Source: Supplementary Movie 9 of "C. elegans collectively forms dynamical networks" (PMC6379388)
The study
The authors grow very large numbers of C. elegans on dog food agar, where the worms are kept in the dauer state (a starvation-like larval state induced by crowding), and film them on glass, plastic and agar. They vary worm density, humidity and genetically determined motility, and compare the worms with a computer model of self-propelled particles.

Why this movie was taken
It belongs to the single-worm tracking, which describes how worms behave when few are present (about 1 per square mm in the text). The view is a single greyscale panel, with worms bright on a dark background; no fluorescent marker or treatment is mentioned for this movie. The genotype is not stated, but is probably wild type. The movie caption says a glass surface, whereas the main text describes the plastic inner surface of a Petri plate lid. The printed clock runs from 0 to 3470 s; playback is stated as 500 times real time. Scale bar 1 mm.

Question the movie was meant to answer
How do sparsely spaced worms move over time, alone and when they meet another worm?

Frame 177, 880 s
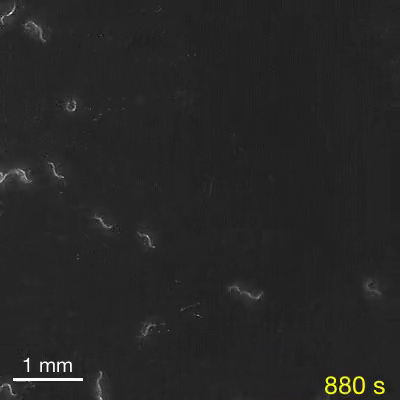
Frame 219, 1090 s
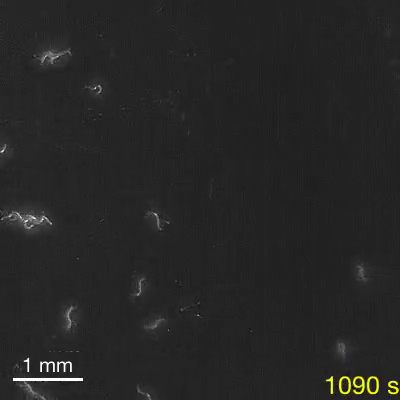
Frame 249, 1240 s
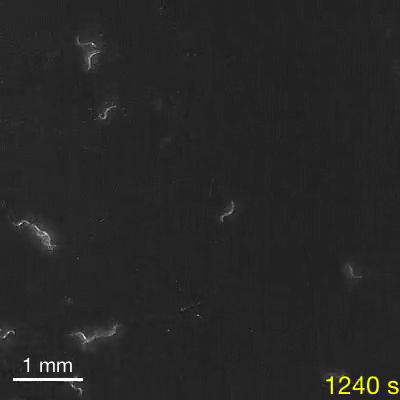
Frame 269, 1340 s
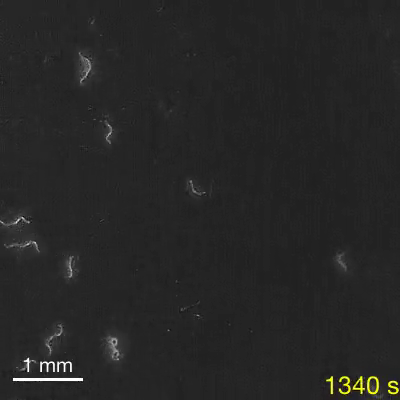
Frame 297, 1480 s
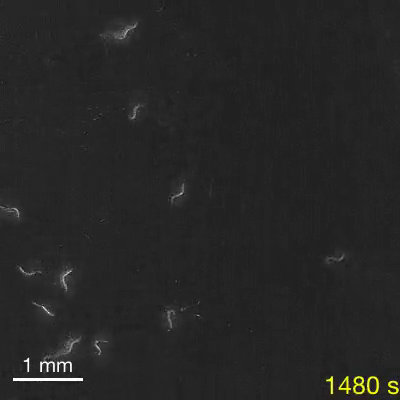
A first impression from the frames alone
Two apparent long-term residents stay within about 1-2 mm for over 40 minutes while others cross the field. Following sampled frames, a worm in the upper part of the field seems to persist from about 690 s to the end. It drifts roughly 1.5 mm one way until about 1680 s, then comes back and stays near its earlier place. Another worm stays toward the far edge from at least 880 s, creeping about 1 mm in 30 min, and pairs with passers-by at least twice. Travellers cover 1-3 mm in 1-3 min. Both residents keep changing posture, so they are active. Such persistence suggests stable differences between individuals, or places with poor grip, rather than brief switching between roaming and local bending. Links between sampled frames and through contacts are inferred.

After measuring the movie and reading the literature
One slow worm stays put; another switches
Among sparse dauer worms on a bare surface, one worm crept slowly within about 1.5 mm for nearly an hour, apparently keeping its slow pace through two long pairings with faster worms, while a second supposed "stay-at-home" worm switched between travelling and staying.

Only one of the two proposed residents behaves as described throughout. The upper worm does not: it travelled 500-800 um per 100 s early on, stopped, moved again at 525-601 um, then settled; 13 of 27 windows were slow. From about f579 it entered a crowd, so its presence at the end is unproven. It is evidence of switching.

The right-hand worm is a genuine slow mover. Linked over two stretches of 1610 and 1570 s, it moved at most 253 um in 18 of 19 single-worm windows and only slightly more in the other. Including windows at the field edge, 22 of 22 were below 310 um, compared with 24 of 108 for other fragments, none of which had more than three slow windows in a row. Its postures vary in the crops, but the correlation test for flexing is weak because it is out of focus.

Two pairings give the most informative test. A worm arriving at 15.3 um/s was held for about 11 min, and one left at 15.8; later one joining at 21.8 was held about 18 min, and one left at 20.6. The worm remaining was slow each time, although the last measurement rests on three steps. This is what lasting individual differences predict. It also supports the resident's identity through contact, but both inferences cannot be independent.

A common memoryless switching process makes such a long slow run unlikely when fitted to the pool (p = 0.00066). Fitted to the upper worm alone it gives 0.0075, rising to 0.21 within its uncertainty, and the right worm was selected after seeing the data. Shared slow switching therefore remains a rival at about 25%. A fixed place with poor grip is unlikely, since most passing worms kept their speed there, though one slowed a little at one site. Stage, health, energy stores and relocation are untested, so a trait cannot be separated from a very long state.

The paper shows a pair moving together for 620 s, mentions about 21% halted worms in its optogenetic strain and uses inactive model particles; its motion estimates come from 13 s tracks, without individual persistence. Dauers are already known to divide into quiescent and mobile groups and to switch, and worms with the same history differ. Movie 2 shows halted and fast worms together over minutes but cannot test the hour.

What remains new is narrow: one dauer slow for about 54 min, with slow and fast paces apparently preserved through 2 of 2 pairings. It is a new case of known biology.

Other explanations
1. One shared switching process with long dwell times, the right worm being an extreme draw: about 25%. For: the upper worm switches (13 of 27 slow); within-track displacement correlates 0.52-0.58 up to 400 s and 0.26 at 800 s (25 pairs). Against: a check transition test; speeds kept across 2 of 2 pairings. A non-memoryless process was not tested.
2. Poor grip at a place: about 7%. Against: tracks 43 and 49 crossed the right-hand areas at 20-22 um/s (18-21 overall), track 50 at 11.8 (10.8 overall); track 10 unchanged (10.5 vs 10.6); fast worms left the pairing site at 15.8 and 20.6 um/s; the resident drifted over 1 mm. On the other side, track 11 was slower at one site (6.6 vs 7.4) though faster at another (12.6). A water film carried by the worm is not excluded; no relocation test is possible.
3. Different worms in turn: excluded within isolated stretches by 10 s linking; about 10% across pairings; unresolved for the upper worm after f579.
4. Fast tight circling aliased by 10 s frames: not tested; it would alter mechanism, not low displacement.
5. Length bias: travellers leave the field, exaggerating contrast, but five travellers tracked 600-1190 s stayed mostly fast. ICC 0.50 (0.31 without both candidates, p = 0.002) does not preserve time correlation, so it cannot settle the matter.

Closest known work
Nearest: PMC9749223 (opened passages): dauers on fresh agar divide into quiescent and highly mobile straight-moving groups and later switch. Same: stage, two regimes. Differs: agar, population distributions, authors state individual variability could be missed.
PMC3610905 (opened passages): a worm's behaviour changes only gradually, and worms with identical history differ, with differences decreasing over hours. Differs: adults on food.
PMC3818405 (opened passages): hour-long single-adult tracks off food, a sizeable fraction directed and others not.
PMC13252393 (opened passages): network model with density-dependent roaming-dwelling switching.
PMC2762077, PMC8660023, PMC11422485: search abstracts only.
Left as new: one dauer on a bare surface kept slow for about 54 min, with slow and fast speeds apparently retained through 2 of 2 pairings.

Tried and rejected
Stage drift: rejected. First posture correlation was dominated by the halo and crashed; repeated with high-pass filtering but still weak for blurred worms. Body length as a stage marker: inconclusive. Two discrete populations: broad histogram, no clean gap. Fixed poor-grip site: disfavoured. A shared memoryless switching process: disfavoured but not excluded. My earlier statements that the right worm never exceeded 253 um and that switching best explains both worms are withdrawn. Searches found no closer case.

